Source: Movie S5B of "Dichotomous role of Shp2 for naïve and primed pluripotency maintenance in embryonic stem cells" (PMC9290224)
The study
The authors perturb the phosphatase/adapter Shp2, by knockdown or with a chemical inhibitor, in mouse embryonic stem cells (ESCs) and test what it does under culture conditions for two pluripotent states, naïve and primed.

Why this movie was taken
It is the standard naïve-medium condition, without Shp2 inhibitor, in a set that compares media. The ESCs carry two Oct4 (Pou5f1) reporters: Oct4-ΔPE-GFP (green), driven by the distal enhancer, associated with the naïve state, and Oct4-ΔDE-RFP (red), driven by the proximal enhancer, associated with the primed state. Cells with both signals are called intermediate. The on-screen label is Serum+LIF+2i; 2i means inhibitors of Mek1 and Gsk3β. The line is normally kept on feeder cells in serum and LIF. Single panel, merged green and red fluorescence, one fixed area imaged every hour; printed clock 0 to 47 h in the frames supplied. Scale bar 500 µm.

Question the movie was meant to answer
How do the green and red reporter signals of these cells behave over time in LIF+2i medium?

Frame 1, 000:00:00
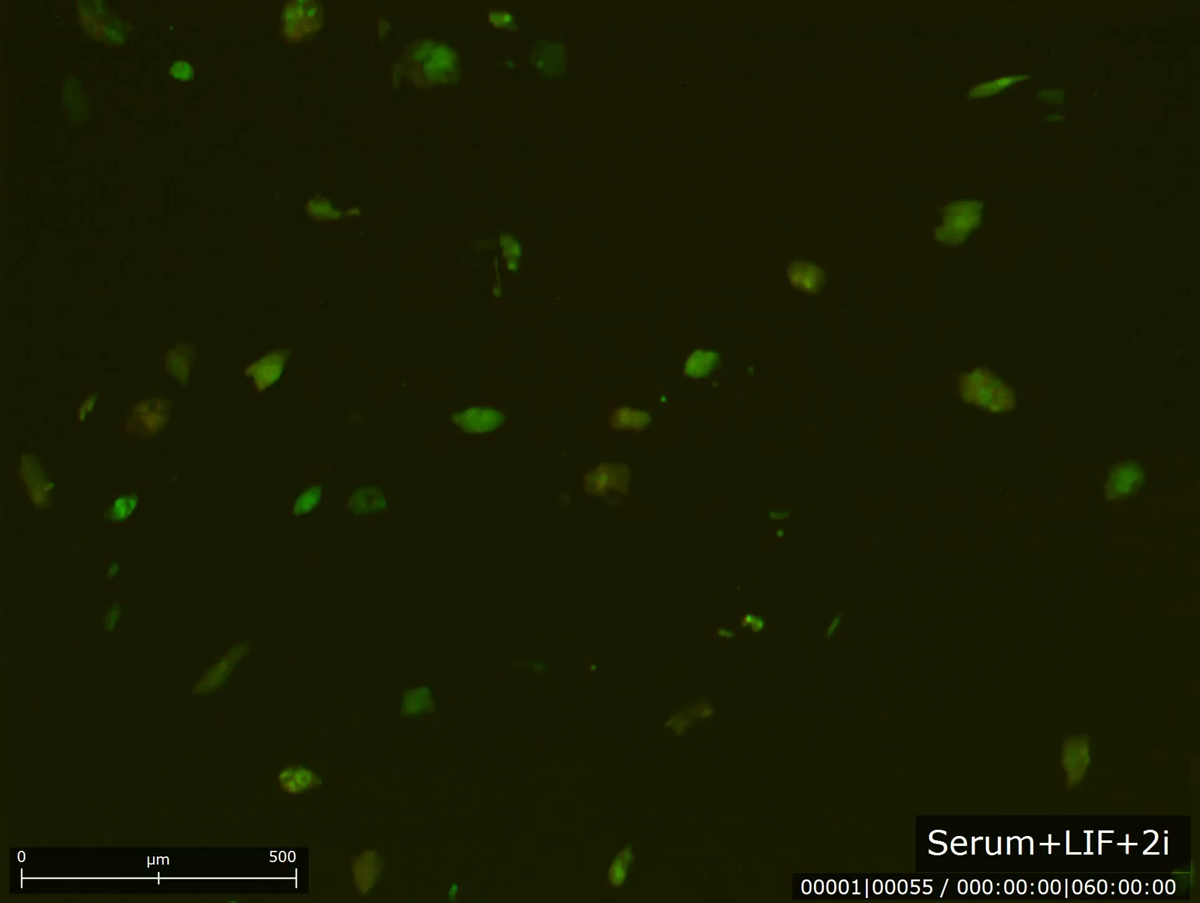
Mouse embryonic stem cells hold the Oct4 gene on through two alternative enhancers, and this line reports which one is in use: ΔPE-GFP reads the distal enhancer, favoured in naïve cells, and ΔDE-RFP the proximal enhancer, favoured in primed cells. From other work, LIF sustains self-renewal through Stat3, Mek1 inhibition blocks the Fgf–Erk signal that pushes cells out of the naïve state, and Gsk3β inhibition stabilises β-catenin and relieves Tcf3 repression of naïve genes. Serum alone leaves ESCs heterogeneous, so this film asks whether 2i draws a mixed population toward distal-enhancer use. Fluorescent proteins are usually long-lived, so RFP could linger after its enhancer falls silent.

At the start the population is sparse and mixed. Some forty small, well-separated groups are lit, many 50–100 µm across and so probably several cells each, with smaller bodies that may be single cells or fragments. Most express GFP, but its level varies widely between colonies. Many carry RFP as well, making them intermediate, and some combine both unevenly within one colony; a clearly RFP-only colony is hard to find. Several colonies are flattened or spindle-shaped rather than domed. Any feeders, being unlabelled, would be invisible here.

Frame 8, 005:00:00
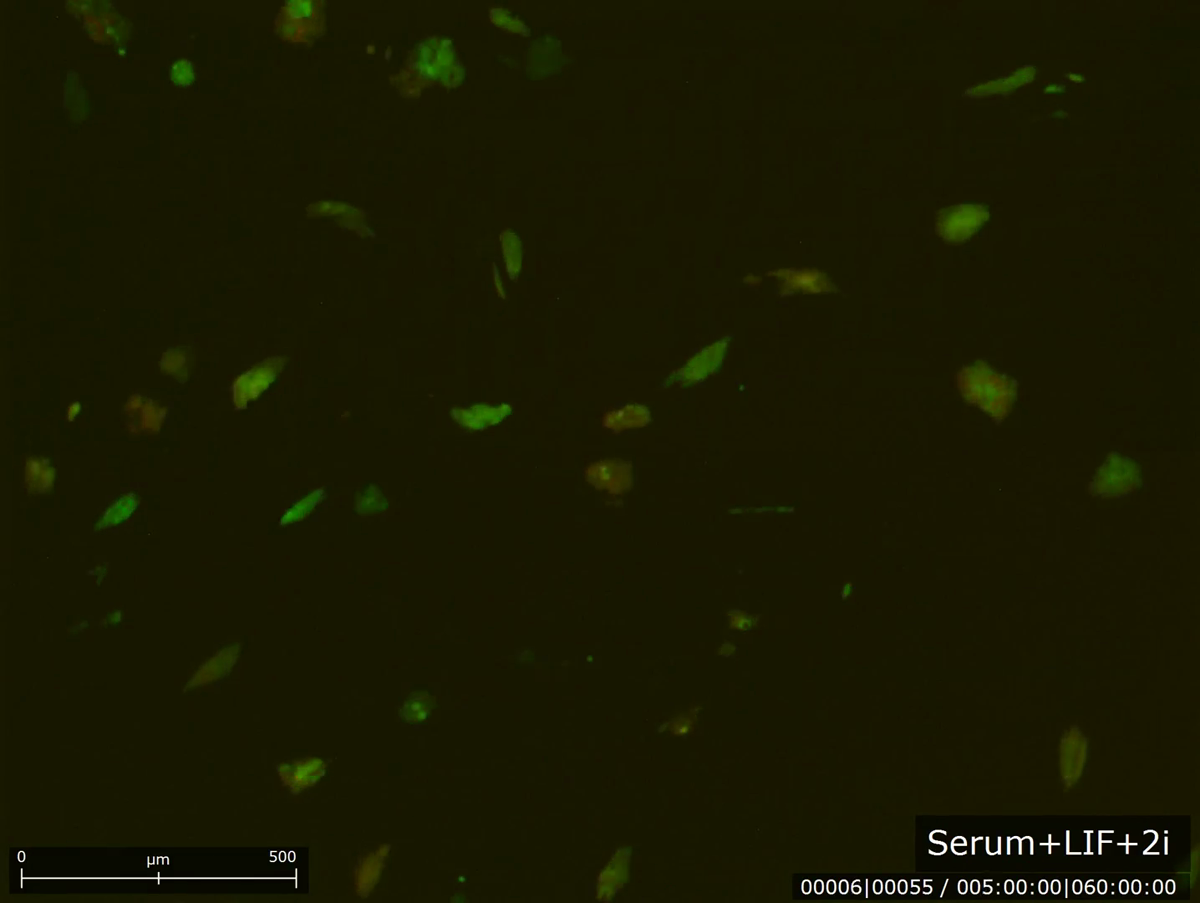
The colonies are reshaping and still accumulating both reporters, with no switch yet. Several compact groups stretch progressively into spindles: a rounded GFP colony near the middle of the field roughly doubles in length, a GFP colony to the left tapers, and an intermediate colony to the right draws out along the substrate, with a small RFP-containing body now beside it. One faint GFP body becomes a thread over 100 µm long. Many spindles lie along a similar diagonal, so they are probably being squeezed or guided by aligned, unlabelled feeders; simple spreading on the dish is the alternative.

The lit area grows by about 16%, partly through flattening, and a few small, weakly lit groups shrink or break into brighter points, which could be rounding for division or early death. Most colonies keep their own GFP-to-RFP balance, and patchy colonies stay patchy. Total RFP rises by about a fifth, somewhat more than GFP, so the proximal enhancer is probably still active in many cells, unless RFP made earlier is only now maturing.

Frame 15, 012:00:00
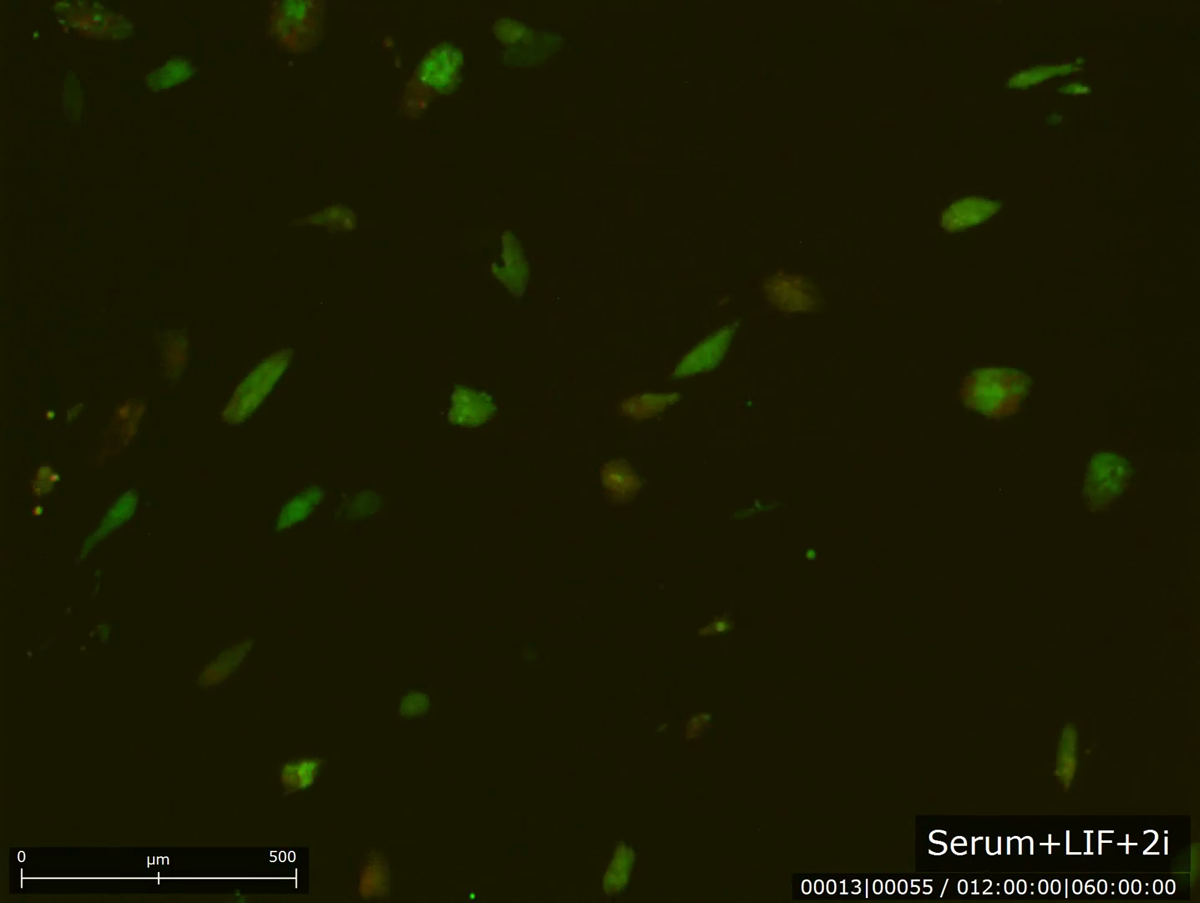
Distal-enhancer output is becoming uneven within mixed colonies, while the population as a whole has not switched. In the large intermediate colony toward the right, ΔPE-GFP brightens in the middle, so marginal patches with less GFP now look RFP-rich; ΔDE-RFP itself is still present throughout the colony, including its centre. The centre therefore holds cells carrying both proteins, which favours a local rise in distal-enhancer activity over simple sorting of RFP cells to the edge, though GFP-high cells outgrowing or overlying their neighbours would look similar. Near the top, a compact GFP colony sits beside an RFP-bearing lobe that was already on that side at the start and has since become brighter and more distinct.

The stretching noted earlier is reversible: the drawn-out intermediate colony and an elongated GFP colony near the centre pull into compact mounds, while others lengthen. Two adjacent GFP bodies merge into one, so colonies also enlarge by joining. Growth is uneven; the large right-hand colony now covers about half as much area again as at the start. At the left edge, small bright beads appear beside a shrinking intermediate group, probably dying cells. Total RFP is about 30% above its starting level but has nearly stopped rising since 8–10 h, which fits early proximal-enhancer activity that is now slackening.

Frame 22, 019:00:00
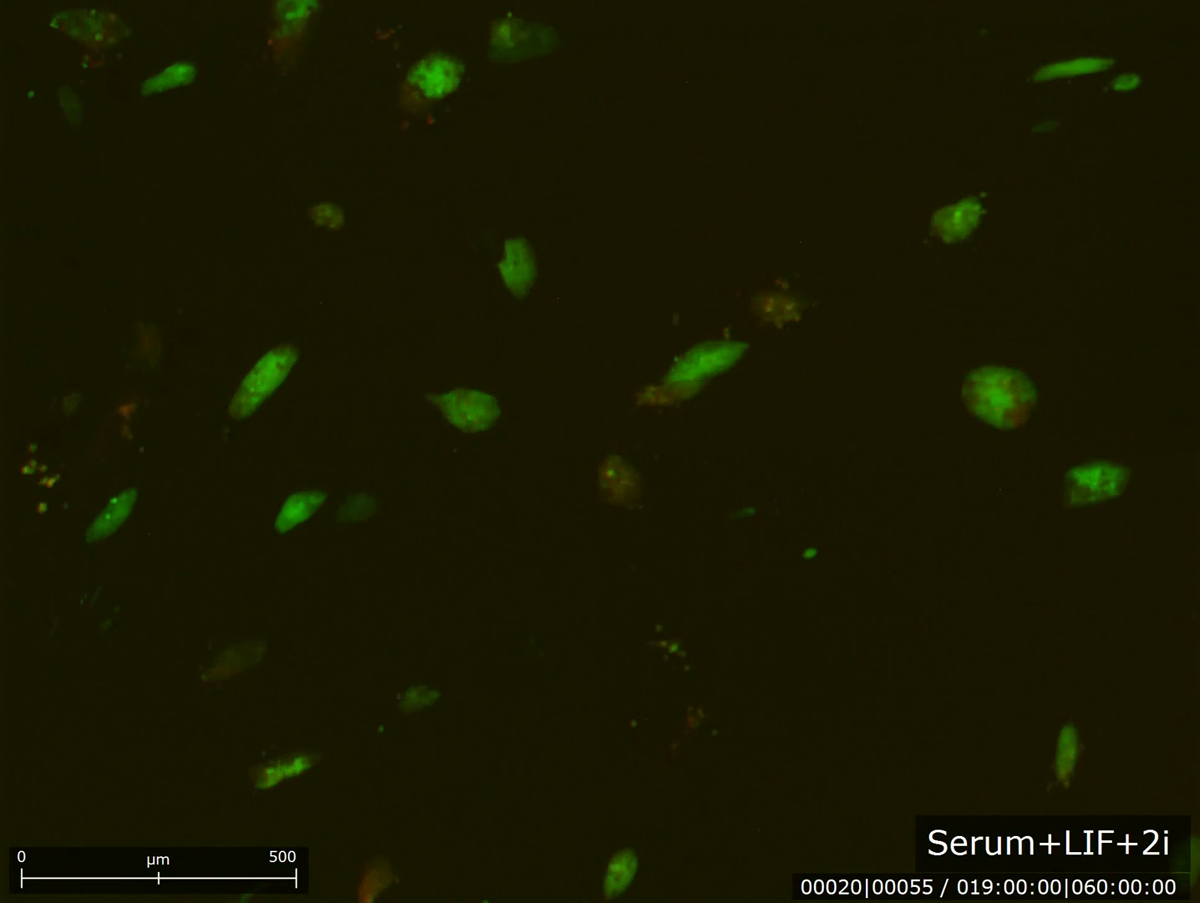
The culture is shifting toward distal-enhancer use in two ways: RFP-carrying and weakly lit groups break up, and surviving GFP-high colonies grow and brighten. The dim intermediate group between the centre and the large right-hand colony is still smooth at 14 h, develops bright points by 16 h and is a cluster of beads by 18–19 h, which fits apoptotic fragmentation. Two small groups in the lower middle and the one at the left edge also scatter into specks, so this beading is better read as death than as rounding for division. RFP-bearing specks also appear around mixed colonies near the top.

Total GFP rises by about 30% since 12 h, whereas RFP peaks near 13–15 h and then begins to fall. In the large right-hand colony, GFP spreads through most of the mass and only one edge patch still looks RFP-rich. Its total RFP is nearly unchanged while its area grows by about 30%, so RFP is being diluted more than removed, and rising GFP hides what remains. That fits RFP production no longer keeping pace with growth. Selection among groups is probably also involved, but some dim GFP groups fade too, and RFP persists elsewhere. Near the centre, a GFP spindle now abuts an RFP-rich neighbour, each keeping its own reporter balance.

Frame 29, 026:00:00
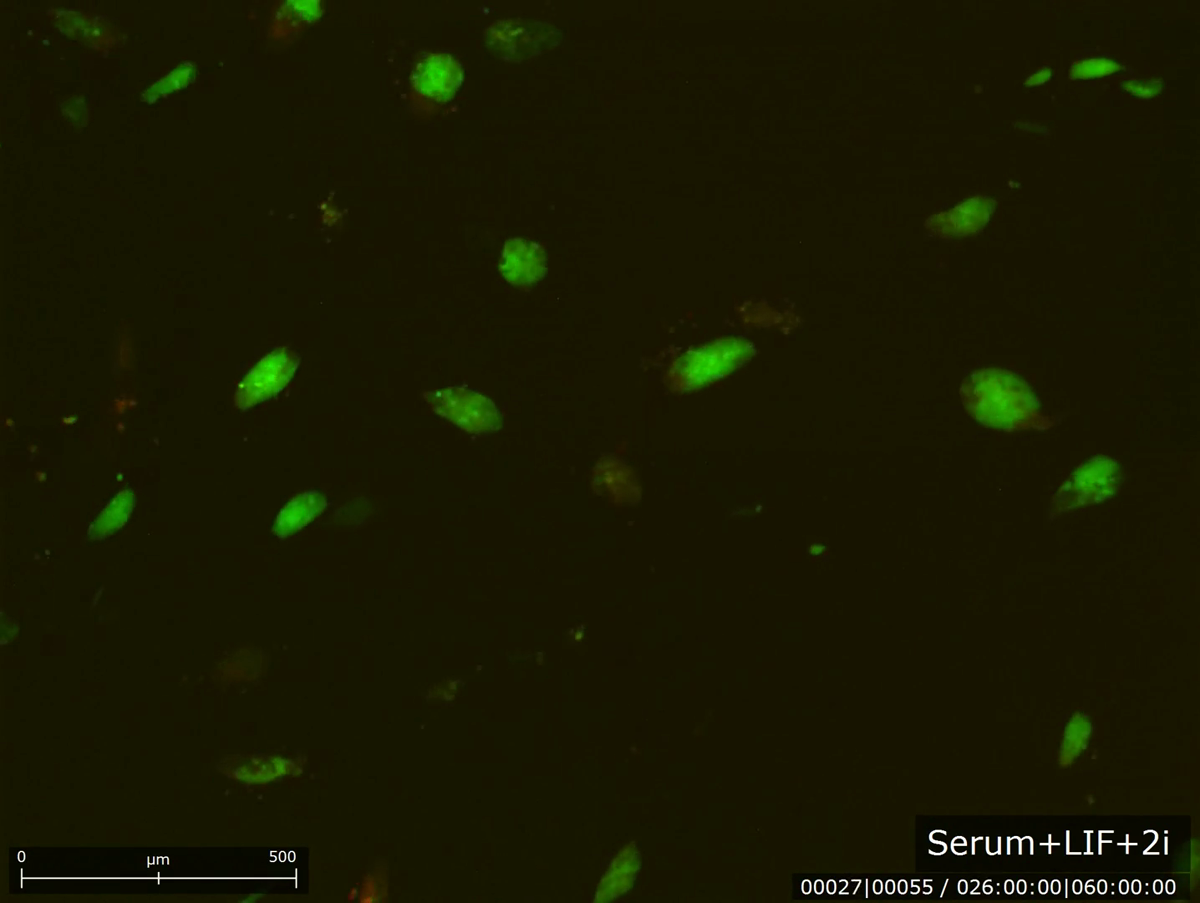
Whole RFP-carrying groups are still being lost, while the survivors keep building GFP and dilute their remaining RFP. Beside the central GFP spindle, the RFP-rich neighbour dwindles from about 22 h and leaves a thin rim and scattered specks by 26 h, as the spindle brightens. This looks more like death or shedding than conversion, although some cells could have been covered or could have lost RFP in place. In the large right-hand colony, the edge patch juts out as a small, still attached tail, which fits sorting or protrusion of cells that have gained little GFP. RFP density nevertheless falls by about a quarter since 19 h in that colony's core as well as its rim, with no shedding that could account for the core, so the decline is not simply a trimming of its edges.

A small intermediate group in the upper left and a dim GFP group in the lower middle break into specks, so low reporter output of either kind marks vulnerable groups. One dim intermediate group near the centre persists, fading but intact.

GFP-high colonies also remodel: one in the upper middle rounds into a compact mound, and the top-right spindle pinches into two around 25 h. Several GFP-high colonies now cover two to three times their starting area, and total GFP has more than doubled, so growth and brightening of survivors contribute to the enrichment along with loss of RFP-carrying groups.

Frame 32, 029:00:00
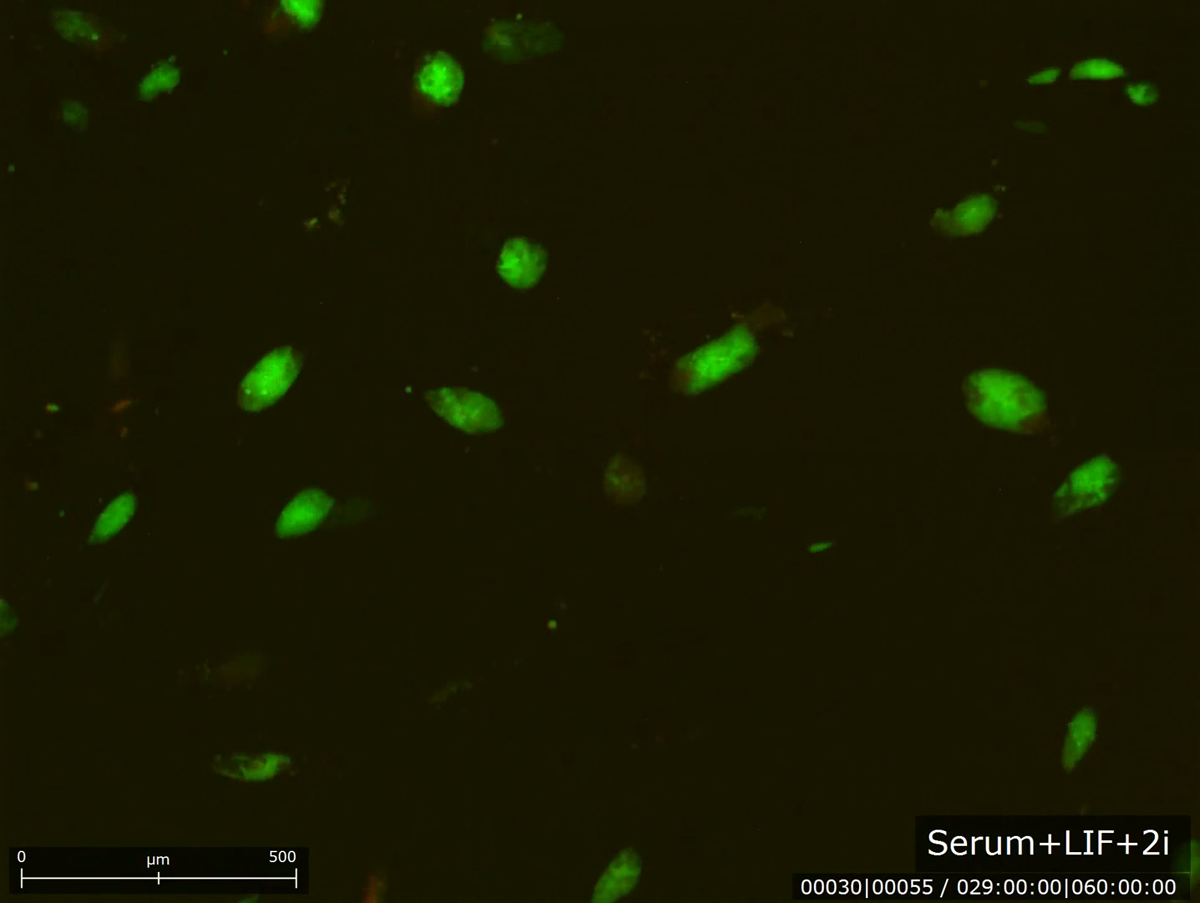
The GFP-high colonies keep consolidating while shedding continues at their edges, but not every RFP-carrying cell is leaving. In the large right-hand colony, the RFP-bearing tail is drawn back into a more compact patch against the GFP mass by 29 h, so those cells remain attached and reversible protrusion fits better than extrusion. The central GFP spindle enlarges slightly and keeps an RFP-bearing end, while the dim remnant of the beaded intermediate group on its other side thins further.

GFP colonies lose material too. The one left of centre carries a bright GFP bead at its tip, which separates by 28 h, probably a dying or extruded cell. The upper-left spindle contracts into a short, ragged mound.

The dim intermediate group near the centre rounds up and stays intact, losing some RFP without obvious GFP gain, so low output does not mean prompt death. Elsewhere, the upper-left debris disperses and a faint lower-left group thins out. Total GFP rises by about 13% in these three hours while the lit area hardly changes, so the survivors are mainly brightening.

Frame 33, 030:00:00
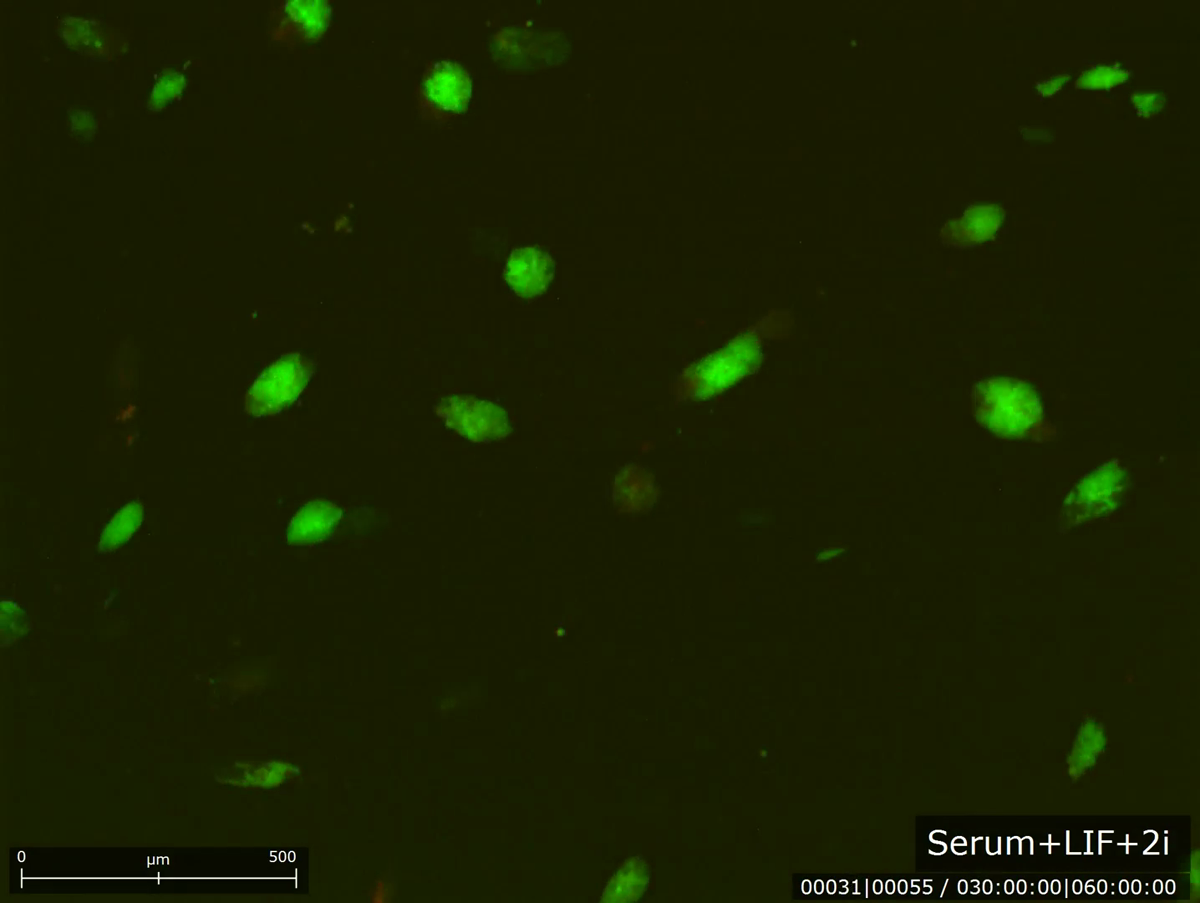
The GFP-high colonies hold their distal-enhancer state through this hour, while loosely attached remains around them are cleared. The bead shed by the colony left of centre is gone and that colony's pointed tip has become blunt. The specks flanking the central spindle largely disappear, the dim RFP-bearing remnant beside it shrinks to a smooth patch, and the upper-left debris thins. Such loss suggests that detached, dying material is drifting off. All colonies shift together and the background rises; companion wells filmed in other media jump at the same hour, so the whole plate was probably handled or its medium changed, which would also explain the abrupt clearing. The sudden drop in measured RFP at this step should therefore not be read as enhancer silencing, nor the small gain in GFP as new expression.

In the large right-hand colony, the RFP-bearing cells bulge outward again as a small lobe, supporting reversible protrusion by attached cells. Another RFP-bearing patch remains at the opposite margin, and the dim intermediate group near the centre stays intact. RFP-carrying cells thus persist at 30 h, though an hour is too short to tell stable protein from continuing proximal-enhancer activity.

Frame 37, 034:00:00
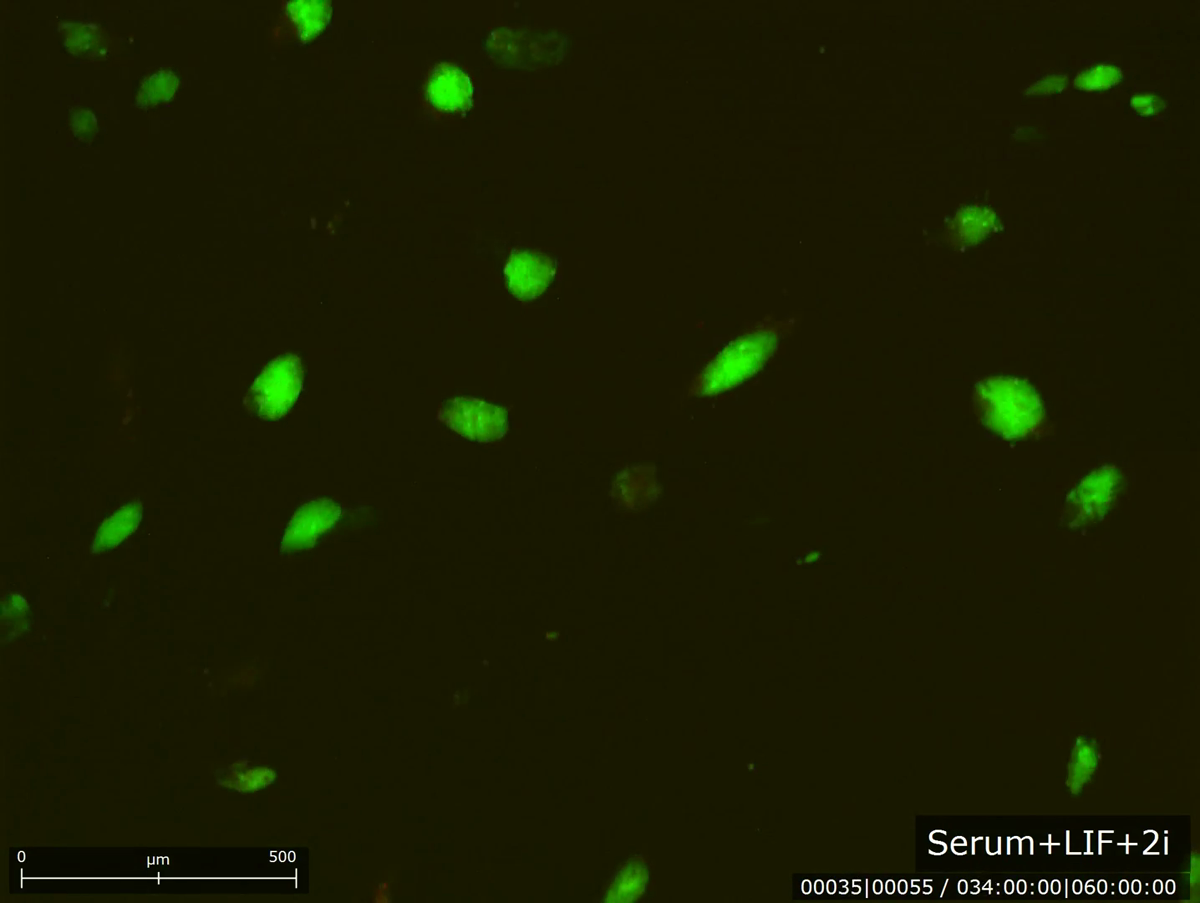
The surviving colonies are losing RFP both by shedding cells and by fading in place. The dim paired group near the top keeps its outline and GFP while its RFP patch becomes hard to see. This fits proximal-enhancer silencing followed by RFP decay or dilution, though covering or loss of a few cells remains possible. Around the large right-hand colony and the central spindle, RFP-bearing margins shrink to thin rims as the GFP cores stay bright. The step at 30 h accounts for some dimming, but RFP still declines after 31 h while total GFP rises by a further tenth.

GFP does not guarantee survival. The mixed colony in the upper right sheds beads from its margin by 33–34 h, probably dying cells, although its bright core remains. A small isolated GFP body rounds up by 31 h and begins to lengthen again by 33–34 h, with a tiny fragment beside it; reversible retraction with blebbing fits better than division. In the dim intermediate group near the centre, RFP falls but total GFP does not, and GFP becomes patchy, brighter along one flank than over the RFP-bearing middle. The group is therefore losing RFP rather than failing as a whole.

